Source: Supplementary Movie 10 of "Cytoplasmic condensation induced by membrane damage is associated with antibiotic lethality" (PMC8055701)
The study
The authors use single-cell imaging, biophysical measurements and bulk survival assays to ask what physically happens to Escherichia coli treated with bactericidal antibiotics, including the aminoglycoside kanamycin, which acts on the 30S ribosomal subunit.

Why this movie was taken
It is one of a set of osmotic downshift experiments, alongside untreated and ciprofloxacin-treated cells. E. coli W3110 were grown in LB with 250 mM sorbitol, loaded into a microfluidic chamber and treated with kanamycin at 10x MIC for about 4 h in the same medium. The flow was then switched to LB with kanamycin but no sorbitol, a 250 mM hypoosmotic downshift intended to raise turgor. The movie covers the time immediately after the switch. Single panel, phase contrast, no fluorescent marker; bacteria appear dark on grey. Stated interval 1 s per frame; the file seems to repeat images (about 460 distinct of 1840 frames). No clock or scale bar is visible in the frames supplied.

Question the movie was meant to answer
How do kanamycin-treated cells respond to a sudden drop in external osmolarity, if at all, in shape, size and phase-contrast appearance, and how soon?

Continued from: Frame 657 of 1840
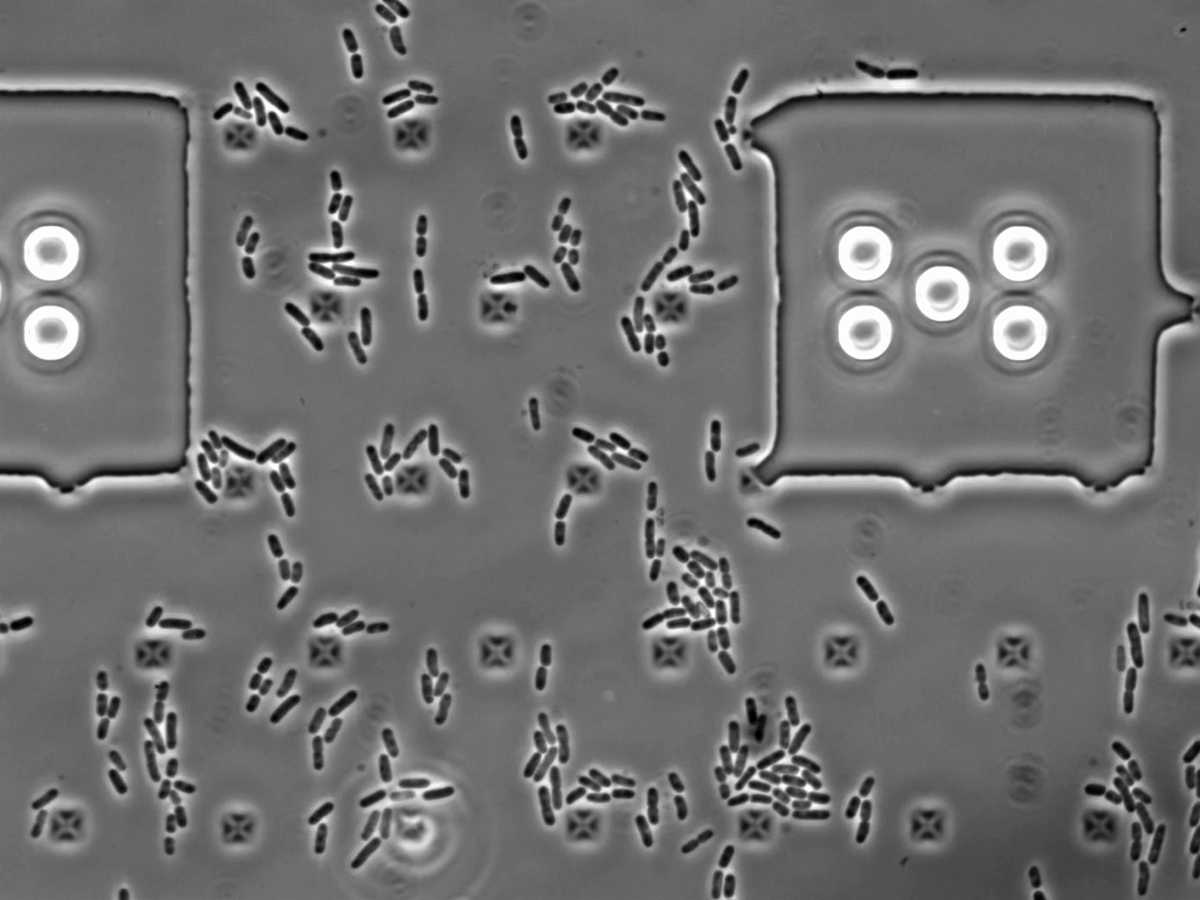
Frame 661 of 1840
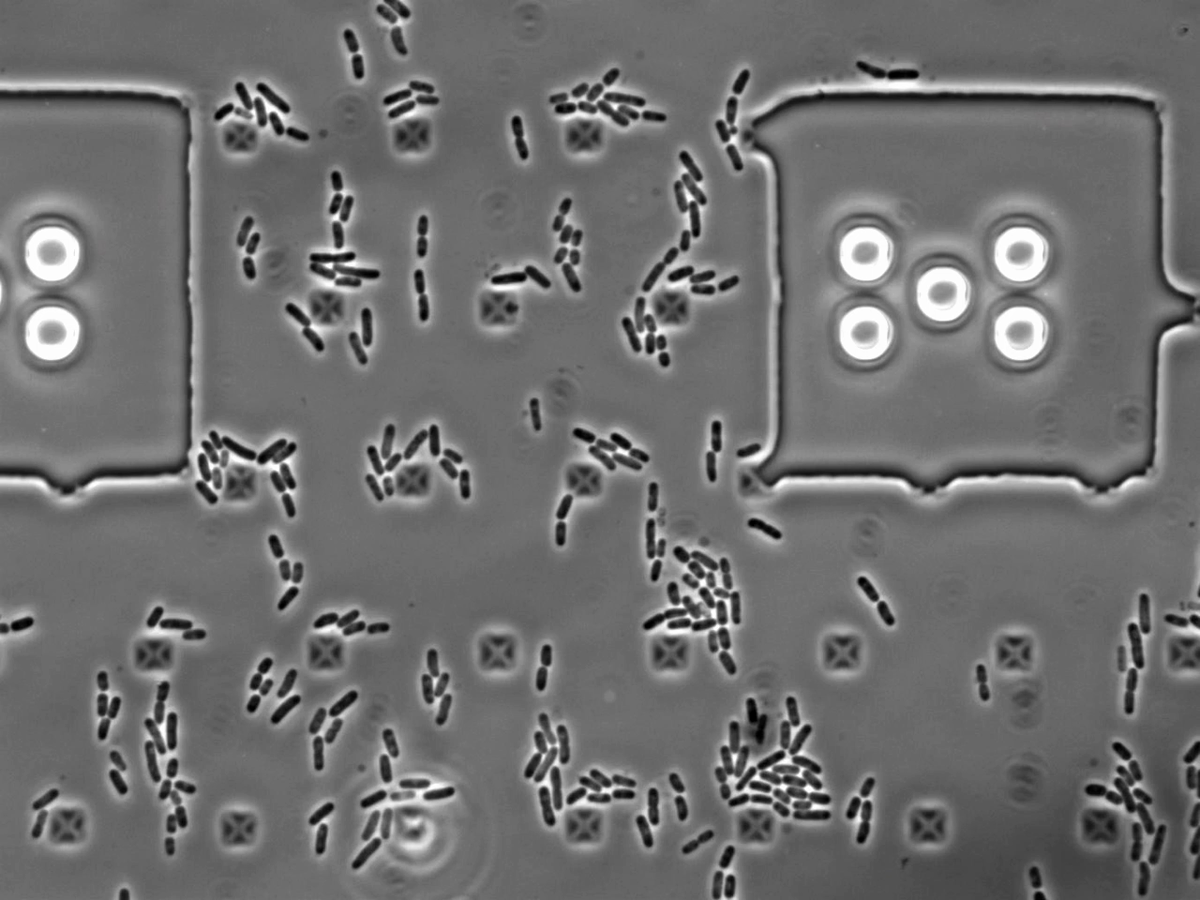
The kanamycin-treated cells keep their volume and shape over this step of one to four seconds. Rods in pairs, chains and packed clusters stay straight-sided, the pale rod beside the dark chain persists, and no cell bulges, blebs or bursts.

The whole field shifts slightly, and most rods look a few percent darker by the end. The chamber's fixed structures move and change contrast with them, so this is most simply a stage and focus step. It is neither swelling nor a sudden concentration of the cytoplasm. A pressure change in the flow could also flex the chamber, but that would not show that the sorbitol-free medium has arrived.

If the shock did arrive within this step, it caused no synchronous expansion large enough to see. The step is too short to say anything new about slower solute loss or volume recovery.

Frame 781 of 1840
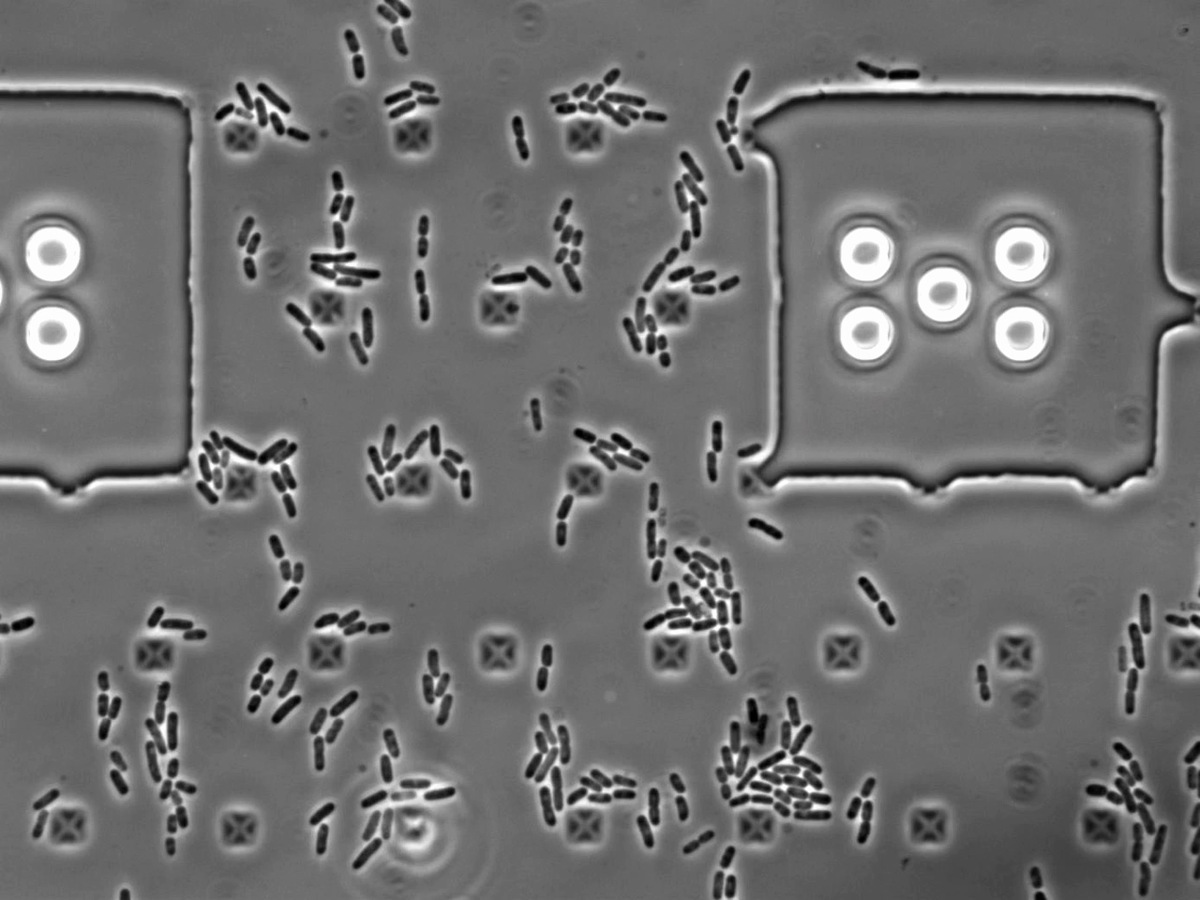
The kanamycin-treated cells are slowly losing phase darkness without swelling. Over this interval, 30 s or up to about 2 min, more than four in five rods become paler, on average by about 2% and in the most affected by 6 to 7%, while some do not change. Small focus drift may add to this, but it cannot explain neighbours fading to different degrees.

Rods in pairs, chains and clusters keep their contacts and nearly their lengths, the pale rod beside the dark chain persists, and no cell bulges or bursts. Fading at constant volume is not what water entry alone would do, since dilution needs expansion. It suggests that material is leaving the cells gradually, through membranes damaged to different degrees, while the wall keeps its shape. Cytoplasm rearranging inside the envelope could contribute.

The chains have also not lengthened. This supports arrested growth, as expected if kanamycin is blocking useful protein synthesis, but stalled growth does not reveal turgor.

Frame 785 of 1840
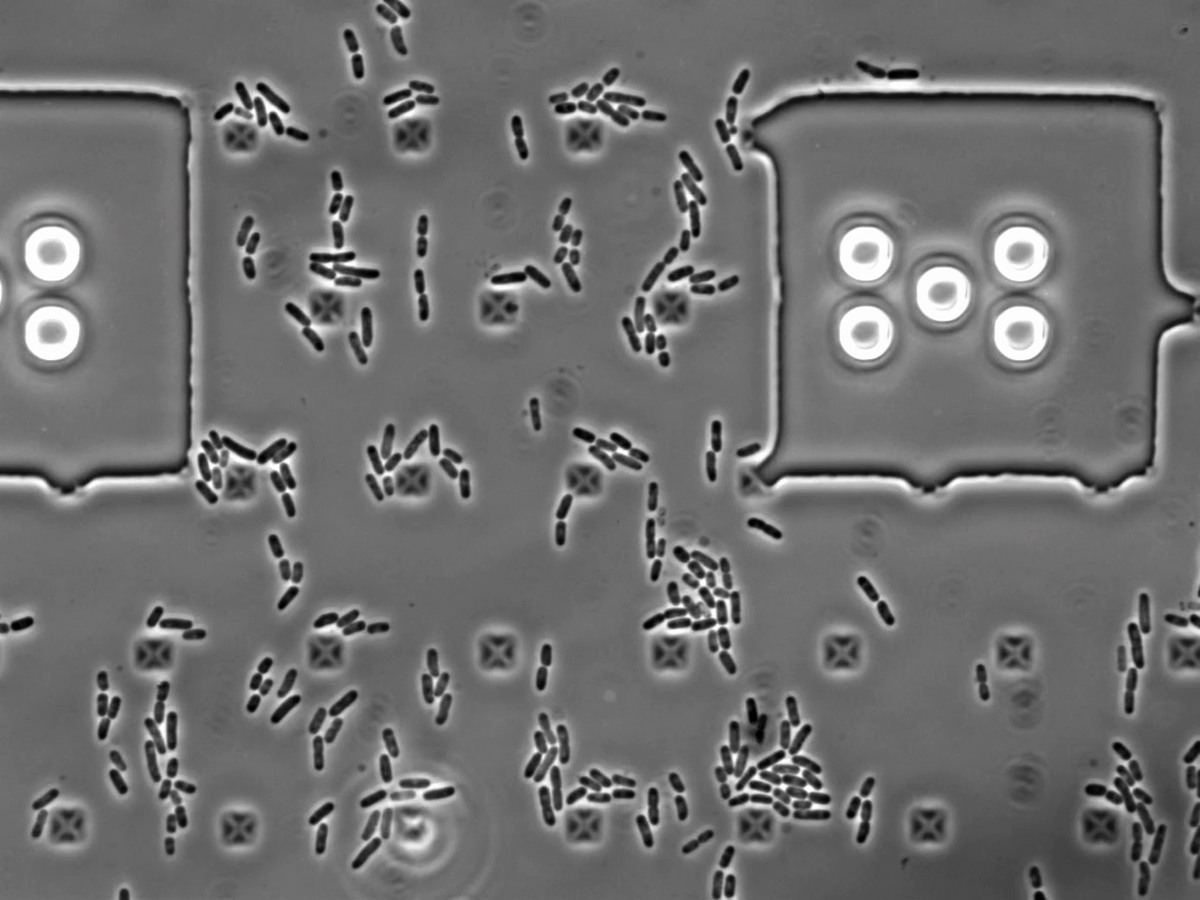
The kanamycin-treated cells show no biological response over this step of one to four seconds. Rods in pairs, chains and packed clusters keep their outlines and contacts, the pale rod beside the dark chain persists, and no cell bulges, blebs or bursts.

The cells again shift very slightly together with the chamber's fixed structures, and a small focus change makes most rods look 1 to 2% darker. Swelling would instead push neighbours apart, spreading each cluster outward from its own middle, so this shared displacement says nothing about turgor. It is probably stage drift, and does not date the arrival of sorbitol-free medium.

The step rules out only a large, synchronous expansion or sudden loss of contents. It is too short to test the slow fading seen before it, and whether low turgor, a load-bearing wall or earlier solute release explains the missing swelling stays open.

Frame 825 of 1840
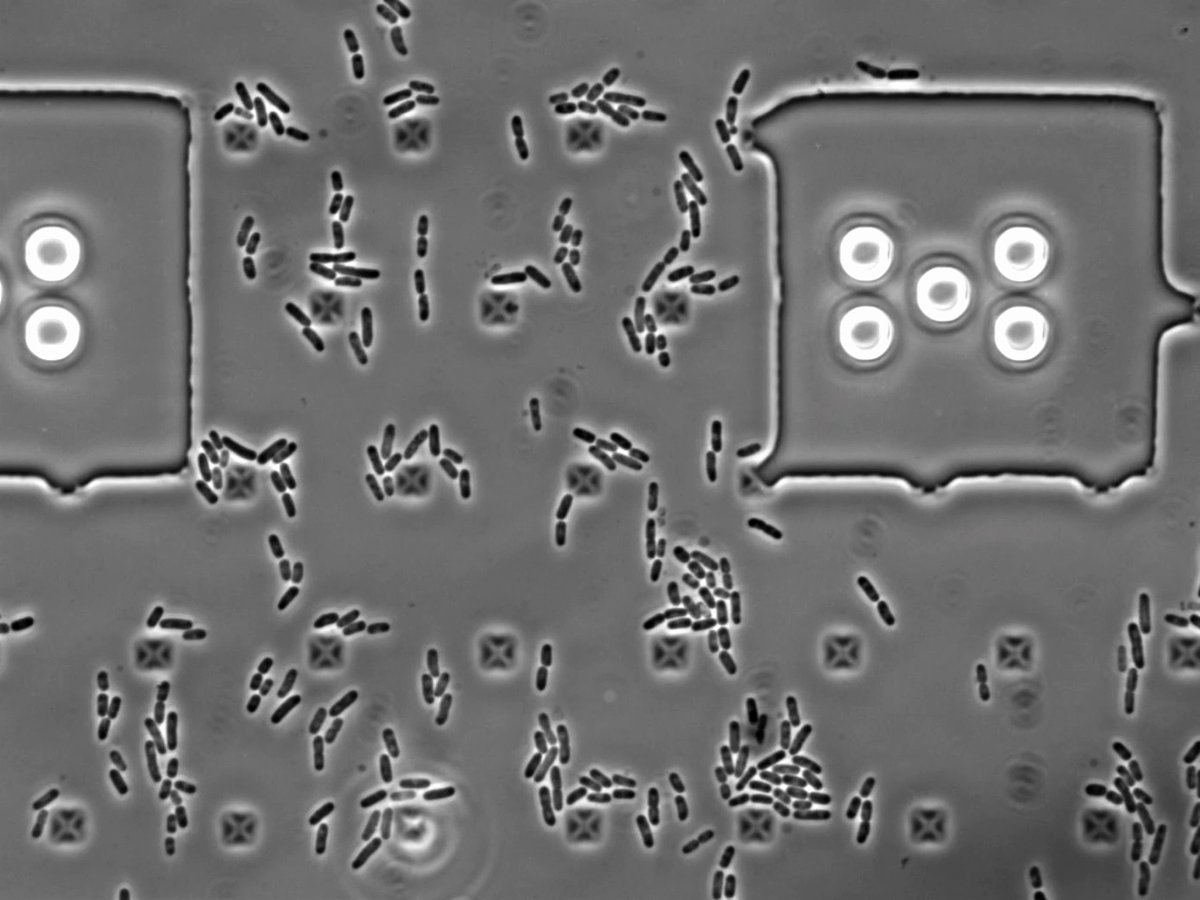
The kanamycin-treated cells are not all in the same state, and a few change state here. The two lower cells of the dark chain beside the pale rod lose roughly a tenth of their phase darkness within this interval, 10 s or up to about 40 s, while most cells elsewhere change little. They neither swell nor burst, so their contents have probably thinned behind a wall that keeps its rod shape. The pale rod next to them does not change, as expected if it had already lost what it could lose.

Isolated pairs, other chains and packed clusters hold their outlines and spacing.

Some rods stay uneven along their length. If cytoplasm has shrunk away from part of the wall, which is only a guess, an intact inner membrane should let water re-expand it when sorbitol leaves. I see no such refilling. That fits a membrane too leaky to respond osmotically, or nucleoid-related unevenness that water entry would not erase.

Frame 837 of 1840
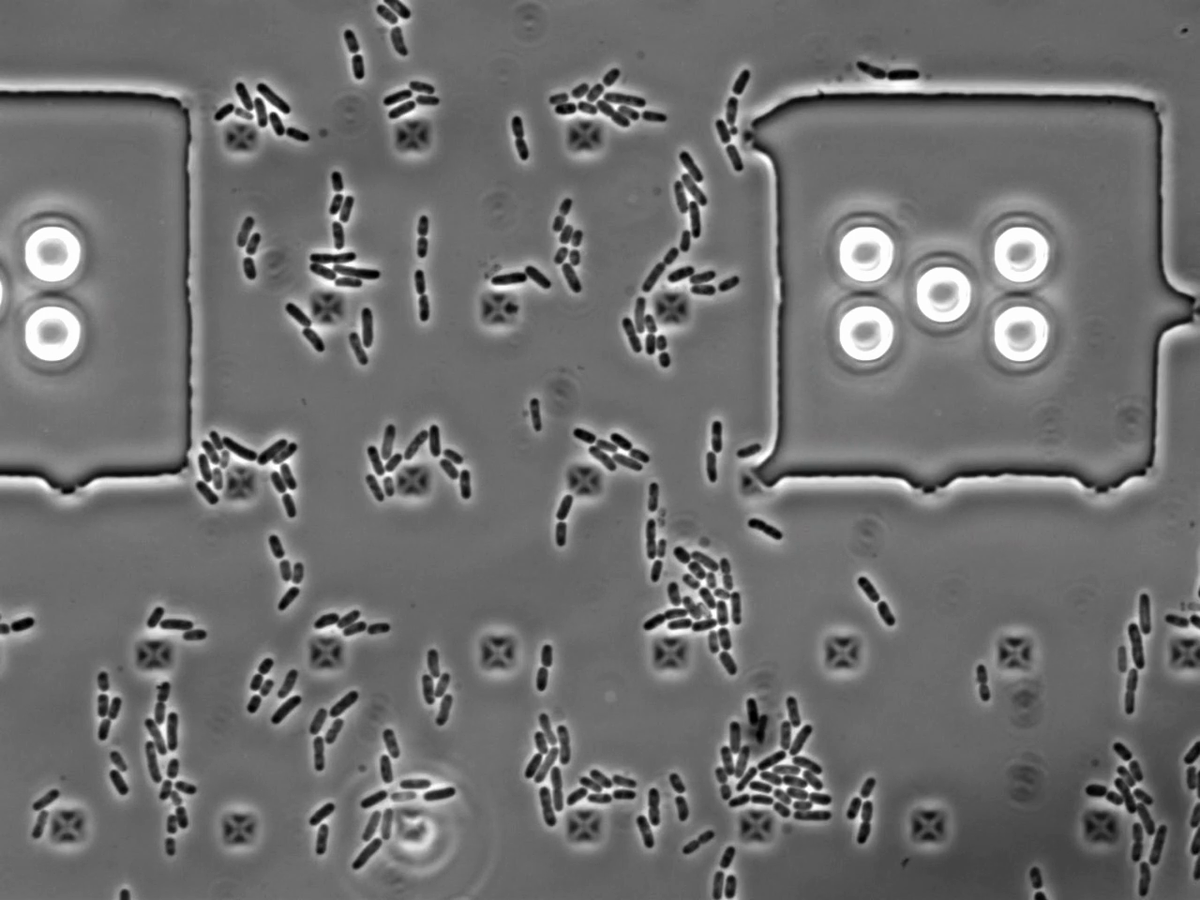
The kanamycin-treated cells show no swelling or burst over a step of about 3 s, or up to about 12 s. Rods in pairs, chains and packed clusters keep their lengths, spacing and contacts, the pale rod beside the dark chain persists, and no cell blebs.

Most rods look about 2% paler by the end, but the focus jumps within this interval and the chamber's fixed structures change their contrast with it. The shared paling is therefore most simply a focus effect and not a burst of water entry. A flow-pressure change could perhaps flex the chamber and alter focus, but that would not show that sorbitol has left. Unchanged cell size and spacing are the safer evidence here, and they still fit a blunted shock, a load-bearing wall or late medium arrival.

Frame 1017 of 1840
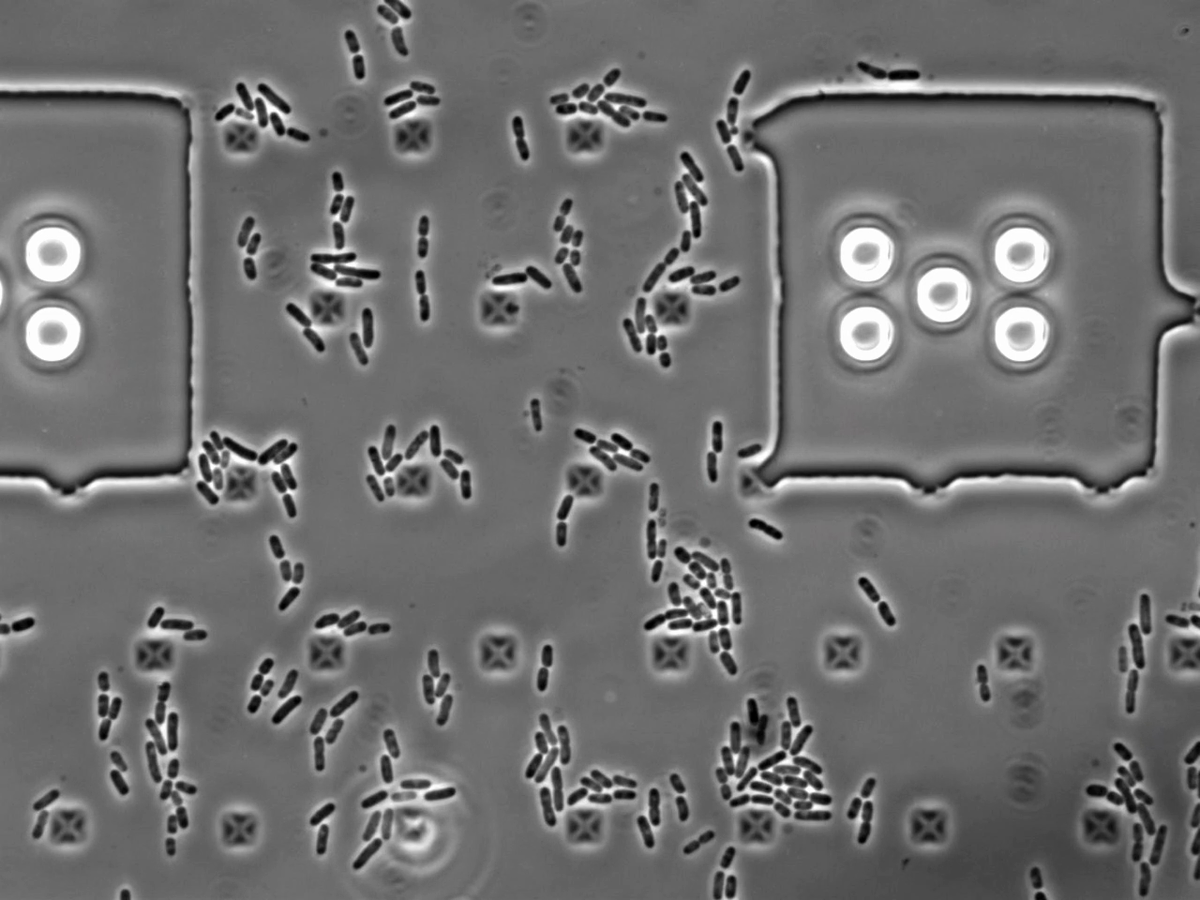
The kanamycin-treated cells continue to fade slowly while keeping their wall shape, over 45 s or up to 3 min. Once the focus has settled, about two in three rods become paler, on average by 1 to 2% and in single cells by up to 6%, while others hold steady. Rods in pairs, chains and packed clusters keep their contacts, and I can follow no cell that swells, bulges or bursts.

Because the cells fade one by one and at different rates, a single osmotic shock acting on all of them is a poor explanation. Gradual loss of contents through membranes damaged by the drug to different extents is more likely, though phase darkness alone cannot say what is leaving.

The granules beside a few cells, including the file above the central cluster, do not move or multiply as the cells fade, so they give no evidence of fresh lysis. The chains have not lengthened, which further supports arrested growth.

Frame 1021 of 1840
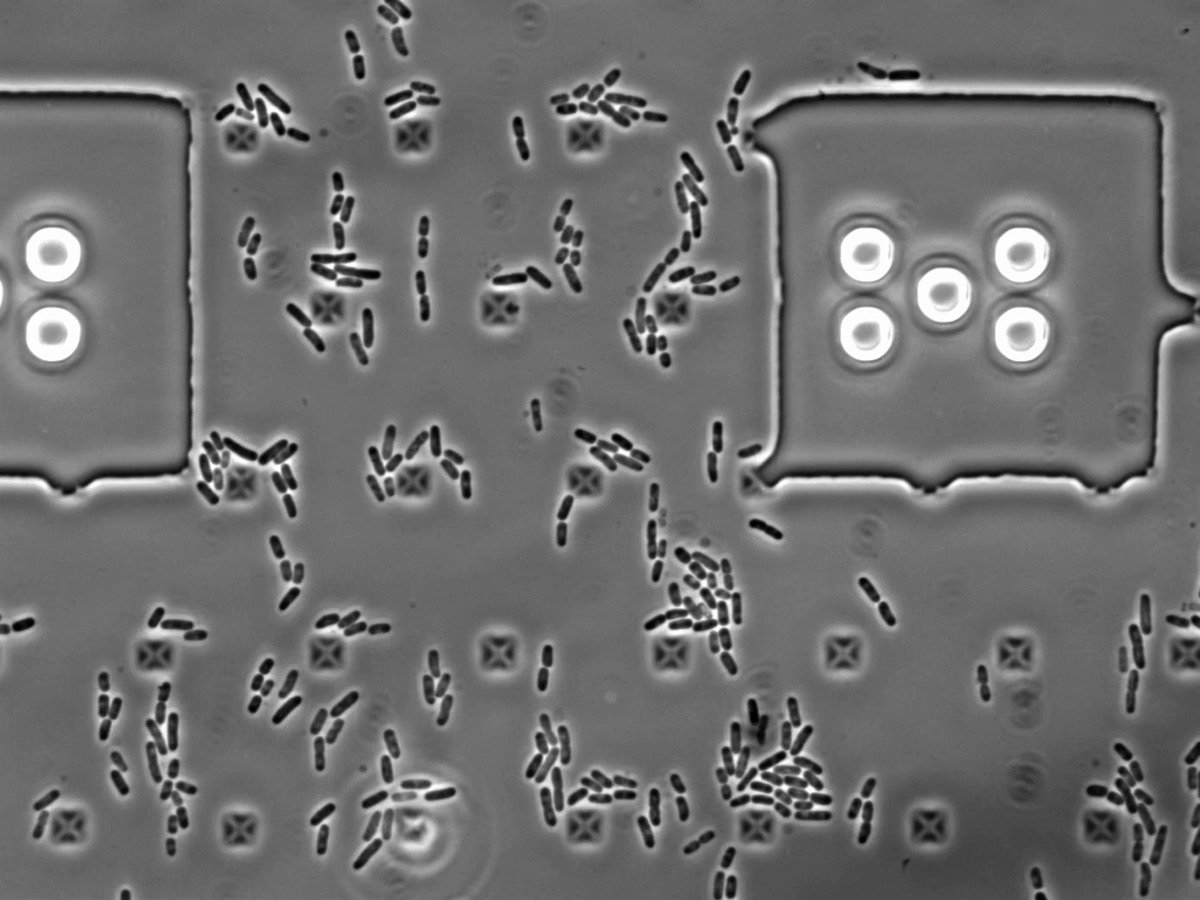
The kanamycin-treated cells show no visible response over this step of one to four seconds. Isolated pairs, chains and packed clusters keep their outlines, phase darkness and contacts, the pale rod beside the dark chain persists, and no cell bulges, blebs or bursts. This rules out only a large, synchronous swelling or sudden loss of contents within the step. It adds nothing about growth or about the slow, uneven fading, which takes much longer to show.

The granules beside the file above the central cluster remain next to the same cells, so they are probably stuck to the envelopes or the chamber surface rather than drifting freely, and they say nothing about medium exchange. Low turgor, a load-bearing wall and earlier solute release all remain possible explanations for the missing swelling.

